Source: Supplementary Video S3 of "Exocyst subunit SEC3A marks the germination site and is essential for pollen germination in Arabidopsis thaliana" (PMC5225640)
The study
The exocyst is a protein complex that tethers secretory vesicles to the plasma membrane. The authors study a T-DNA insertion mutant of SEC3A, one exocyst subunit, and follow the protein tagged with GFP in living pollen grains and pollen tubes.

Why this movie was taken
It shows the tagged protein in a pollen tube; the text cites it for elongating tubes. SEC3A-GFP (green) is expressed from the pollen-specific LAT52 promoter; brightness reports where the fusion protein is and how much is there. There is one panel, GFP channel only, with no separate membrane, wall or nuclear marker. GFP imaging was done on a spinning-disc confocal microscope (488 nm excitation). The plant background (probably wild type Col-0) and the medium are not stated for this movie. No clock is printed, and the frame interval and the length of the white scale bar are not given.

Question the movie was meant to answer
Where is SEC3A-GFP within a pollen tube, and does its distribution change over time?

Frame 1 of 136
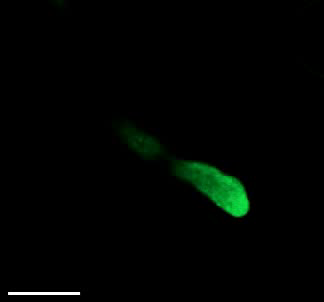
A pollen tube is a single cell that grows only at its apex, where Golgi-derived vesicles fuse with the plasma membrane and deliver pectin and new membrane. From other work, actin cables carry vesicles forward along the cortex, an inverted cone of vesicles fills the tip, and Rho-type GTPases, calcium and phosphoinositides help mark where fusion happens. The exocyst tethers vesicles before SNAREs fuse them, and in yeast and plants SEC3 binds membrane phosphoinositides, so it may help choose the docking site. This movie asks whether SEC3A stays at one place in the tube or shifts over time.

Here the tube already holds SEC3A-GFP in a polarised pattern: signal is strongest in the rounded apex and weakens back along the shank, with somewhat higher signal along the flanks than in the mottled interior. Much of the protein seems to be cytoplasmic, with no sharply separate membrane line; the darker interior patches are probably organelles that exclude it. The tip enrichment fits a pool at the secretory site, but without a cytosolic reference, accessible cytoplasm could contribute. The faint stretch behind probably leaves the focal plane, so its dimness does not show that SEC3A is absent. One frame cannot show whether the tube is growing.

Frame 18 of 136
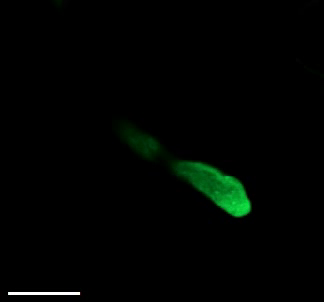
The tube is probably growing, but slowly: the apical dome bulges further by about 5% of the tube's width, from the extreme apex round to the side facing away from the smoother flank, while the shank outline stays put. That is what local wall and membrane insertion would produce, and the lopsided advance suggests that secretion is biased to one side of the dome, though a small focus change could contribute. The notch behind the dome is probably not anatomy but an image seam, since both flanks step sideways at the same level; it serves here only as a landmark.

SEC3A-GFP stays concentrated at the apex as this happens, but its high zone has drawn in toward the dome. The cytoplasm behind it has dimmed, leaving a clearer band along the notched flank. Uniform bleaching would not change this contrast; redistribution or organelles moving into the subapex and displacing cytosol could, as could a focal shift.

Small SEC3A-rich spots now show behind the apex, changing position and number from moment to moment. They may be exocyst on vesicle clusters or endomembranes carried by streaming, but without a second marker their identity is open.

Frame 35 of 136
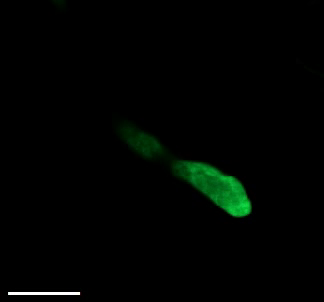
The tube's cytoplasm is being rearranged much faster than the cell is growing. The dome creeps only about another 3% of a tube width, now at its extreme apex and hardly at all on the notched-flank side, while the shank outline holds.

SEC3A-GFP remains highest at the apex, but the apical pool is less dominant. Partway through, a curved SEC3A-rich band bounded a dimmer pocket just behind the dome. That band then broke up, leaving a smaller high zone on the notched-flank side of the dome and a shallower gradient behind it. The protein is thus not clearly richest where the dome moves, although the displacement is too small to settle whether the two are linked.

Farther back, the clear band along the notched flank has become patches and strands around dimmer areas. Streaming that moves organelles or vacuole through the cytoplasm would explain this, with SEC3A filling the spaces between. The faint rear stretch brightens by about 14% while the apex dims, which bleaching cannot do; it may be coming nearer to focus, or receiving cytoplasm. The distinct spots seen earlier have gone or blended in, so they were not stable docking sites.

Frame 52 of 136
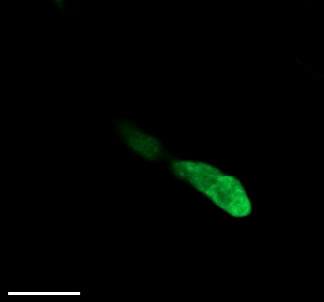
The tube's interior keeps reorganising while the apex makes no measurable advance, so over this interval the SEC3A-GFP changes are not a by-product of growth. The dome and shank outlines match the previous frame.

A SEC3A-poor pocket develops in the subapex and persists, ringed by richer cytoplasm. It is probably an organelle cluster or vacuolar compartment that excludes the protein, though this channel cannot identify it. Behind it, SEC3A-rich cytoplasm briefly forms lengthwise strands, as expected if streaming squeezes cytosol between large organelles. These then largely break up, but the shank as a whole gains signal relative to the apex, and the tip-to-shank ratio falls from about 1.6 to 1.5, its lowest so far.

The high zone now reaches from the dome back along the notched flank and around the pocket, so the apical pool has spread rather than sharpened. Its extension without visible advance weakens my earlier suggestion that biased secretion shaped the dome: much of this pattern may reflect where cytoplasm is accessible, or a change in focus, rather than sites of vesicle tethering.

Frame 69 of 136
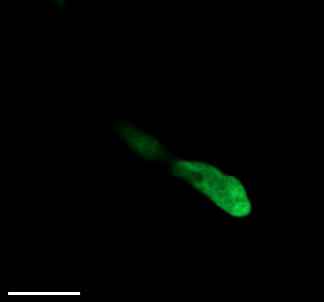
The tube is now keeping SEC3A-GFP high in a smaller apical pool while its cytoplasm keeps moving and its outline stays fixed, so the cell still makes no measurable advance. The subapical pocket gradually fills in, and it was therefore a passing arrangement, not the lasting compartment my last note implied. The shoulder beside the notch dims, leaving SEC3A richest in the extreme dome, with a weaker patch along the adjacent flank. The pool thus spreads and contracts around a persistent apical maximum. Exocyst exchanging between membrane, vesicles and cytosol could do this, but so could cytoplasm being displaced.

In the rear shank, small SEC3A-poor gaps near the smoother flank give way to one rounded, well-defined void, while richer cytoplasm runs as a strand along the opposite flank. The void is probably a vacuole, or possibly a nucleus, moving into the focal plane or enlarging there; either could exclude the fusion protein. Its edge carries no distinct SEC3A-rich rim, which favours cytosol being displaced over recruitment to its membrane.

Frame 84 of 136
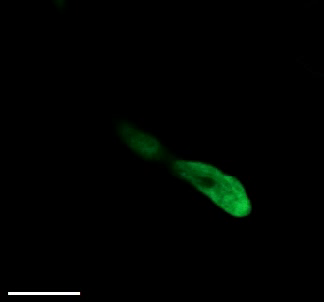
The tube is moving a large internal body toward its tip without visibly extending, since dome and shank keep their outlines. The SEC3A-poor void from my last note shifts forward by nearly its own length, its front advancing about 0.4 of a tube width, and it becomes longer and darker; it looks irregular only while it straddles the image seam. Its coherence argues for one body rather than a chance gap, and its lengthwise travel adds to my earlier idea of focal entry or local enlargement. A vacuole or the vegetative nucleus, carried on the cytoskeleton, would fit: the fusion protein should be excluded from a vacuole and is probably too large to diffuse into a nucleus. Darkening could also mean that its centre came into focus. SEC3A-rich cytoplasm still passes along both sides.

At the apex, the separate dome and flank patches merge into one high zone, which ends biased toward the notched flank, while the subapex becomes mottled again. SEC3A thus keeps its apical maximum as the traffic behind it changes. That is compatible with retention at the tip, but it does not separate tethering from accessible cytoplasm.

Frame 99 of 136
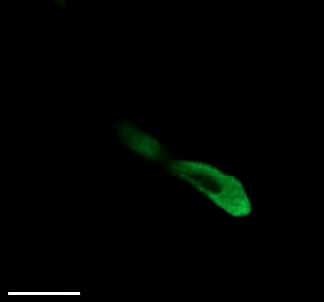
The tube is giving more of its shank to the SEC3A-poor body, which keeps its rounded front as it moves another 0.2 of a tube width toward the tip, about half its earlier pace, and extends rearward as a tapering dark tail. It lengthens mostly in the later part of the interval, squeezing SEC3A-rich cytoplasm into a broad strand on the notched flank and a thin one on the smoother flank; the seam accounts for a straight break along the tail. This favours a vacuole expanding or sliding into focus, though an elongated vegetative nucleus remains possible. Still no rim of SEC3A marks its edge.

The apical SEC3A-GFP maximum contracts into the extreme dome and lies nearer its smoother-flank side, without visible tip advance. It dims in absolute terms, but the cytoplasm just behind it dims more, so the apex stands out slightly better than before. Retention at the tip would explain this; so would cytosol being displaced from the subapex, or a focal change. The faint rear stretch does not dim with the rest but brightens slightly, so bleaching alone cannot account for the pattern.

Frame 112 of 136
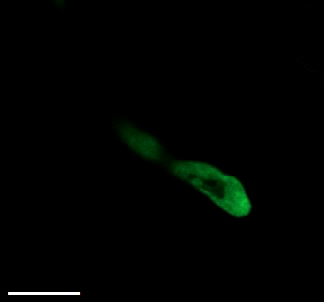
The tube carries the SEC3A-poor body still closer to the tip while changing its shape. Its front advances about another 0.2 of a tube width, at much the same pace as before, but unevenly: the part nearer the smoother flank moves most, so the body broadens across the shank, loses its rounded front and becomes angular. The image seam exaggerates its straight upper edge. Cytoplasm then fills much of the tapering tail, and faint strands cross the dark space. Such deformability favours a vacuole, or several joined vacuoles with cytoplasmic strands between them, over the vegetative nucleus, although a shifting focal plane could contribute.

Later, a rounded SEC3A-rich lump appears behind the body near the smoother flank and becomes more distinct. It is probably cytoplasm bulging between vacuolar lobes; an endomembrane cluster is possible, but its signal does not exceed that of the apex.

Without visible tip growth, the apical SEC3A-GFP maximum shifts from the extreme dome toward its notched-flank side. The preferred region is therefore mobile within the apex, through changing exocyst association or displaced cytoplasm.

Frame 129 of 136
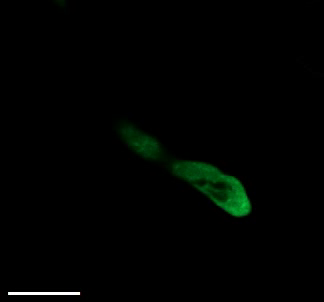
The tube is dividing its SEC3A-poor space into lobes separated by cytoplasm, which strengthens the case for a vacuole system over a single vegetative nucleus. The SEC3A-rich lump behind the space flattens and, by about midway, has merged into a strand. Another strand crosses the front part and persists while its shape shifts, leaving two front lobes and a smaller one behind. This supports my reading of the lump as cytoplasm between lobes, probably reshaped by actin-driven streaming. The front lobes end more rounded and only slightly further forward, and less dark, so some change of focal plane is possible.

Small SEC3A-rich spots come and go along the smoother flank. In the faint rear stretch they are steadier, and one keeps its place for most of the interval. They could be vesicle clusters or endomembranes; the steady one lies far behind the apex, where it need not mark a docking site for tip growth.

At the apex, the maximum loses its compact focus and spreads around the dome, still favouring the notched-flank side, without visible tip advance. SEC3A thus remains apically enriched while vacuolar remodelling goes on behind it, though tethering and accessible cytoplasm remain unseparated.

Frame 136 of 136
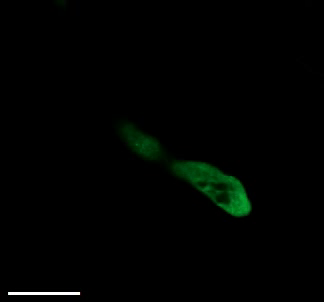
The tube is still subdividing its SEC3A-poor space, again without visible tip advance. The front lobe nearer the smoother flank creeps a little closer to the tip, shortens from behind as cytoplasm fills the space there, and ends more sharply defined. The strand between the front lobes comes to run more squarely across the tube, joining a widened SEC3A-rich junction ahead of the small rear lobe. This is probably vacuole reshaped by streaming cytoplasm, although a focal shift may contribute.

The apical SEC3A-GFP maximum loses contrast and stretches along the notched flank, with still no distinct membrane line. In the faint rear stretch one small spot holds its place throughout and another, already steady in the previous interval, is still there; they may be slow endomembranes or aggregates of the fusion protein.

Overall, SEC3A favours the apex throughout, but the pool's extent and position change. That fits dynamic exocyst association, though accessible cytoplasm remains an alternative, and negligible growth here cannot link its position to elongation.

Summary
A pollen tube grows by directing secretory vesicles to its apex. From other work, the exocyst tethers these vesicles before fusion, and SEC3 may help choose the site through membrane lipids. No clock is given, so times are frame numbers.

At frame 1, SEC3A-GFP was richest in the apical dome and declined back along the shank. The dome bulged by less than a tenth of the tube's width by frame 35, suggesting brief, slow growth, then made no measurable advance. Meanwhile the apical pool spread (frame 52), contracted (69), merged (84), shifted toward one flank (112) and flattened along it by 136. Signal in the front part of the tube fell by about 40%, while the faint rear stretch rose by about a quarter. Bleaching may explain part of the fall but not the rise, so a slow tilt, refocusing or rearward movement of cytoplasm is likely too.

Behind the apex, streaming probably rearranged the cytoplasm. A SEC3A-poor body, distinct by frame 69, advanced until the end, fastest before 84: its front moved from about 1.7 to about 0.75 tube widths behind the tip. It broadened by 112 and was divided by cytoplasmic strands by 136. It is probably a vacuole system, displacing SEC3A-rich cytoplasm toward the flanks, although focal shifts could contribute.

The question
The movie answers this partly. SEC3A-GFP occupies the cytoplasm throughout the visible tube and is enriched at the apex in every frame shown. The apex is brightest in absolute terms at frame 1, but its contrast with the shank is weakest near frame 52 (tip about 1.5 times the shank) and strongest after 112 (about 2.5 times). Part of that late rise comes from the SEC3A-poor body occupying the shank. Its distribution does change: the maximum is compact in the dome at frame 84, toward one flank at 112, and broad at 136. Bleaching alone would not move the maximum.

The movie does not show whether the apical protein is on the plasma membrane, on vesicles or in cytosol, because no distinct membrane line appears and there is no reference marker. Nor can it tie SEC3A position to elongation, since the only advance is slight and early (frames 1 to 35).

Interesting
First, a probable vacuole moves into the region behind the apex after visible advance stops (frames 69 to 136). In growing tubes the apex is a vesicle-filled clear zone, with organelles, nuclei and vacuoles in successive zones behind it [PMC4844360], so this could reflect weakened tip organisation. The vegetative nucleus normally rides about 65 µm behind the tip in growing Arabidopsis tubes [PMC7529407]; a body ending within one tube width of the tip, and splitting into lobes, is unlikely to be that nucleus, though this tube is not clearly growing. I am fairly confident of the exclusion, moderately of its being vacuole, and unsure of any link to arrest. A tonoplast marker with a nuclear marker, in growing and arrested tubes, would test this.

Second, the SEC3A maximum wanders within a non-advancing apex. SEC3A's association with the tip may be dynamic without net growth, or accessible cytoplasm may shift. A review reports GFP-SEC3A only at the plasma membrane at the tip of growing tubes [PMC7859277]; the mainly cytoplasmic pattern here could reflect halted growth, expression level or the construct. I am confident of the movement, not its cause. Ratio imaging against free cytosolic RFP, plus photobleaching recovery, would separate these.

Third, small SEC3A-rich spots appear in the shank and rear stretch. Most are fleeting, but two in the rear stretch keep their places for ten frames or more near the end. They could be exocyst on endomembranes or fusion-protein aggregates; confidence is low. Co-imaging with another exocyst subunit and Golgi or endosome markers, using native-promoter expression, would help.

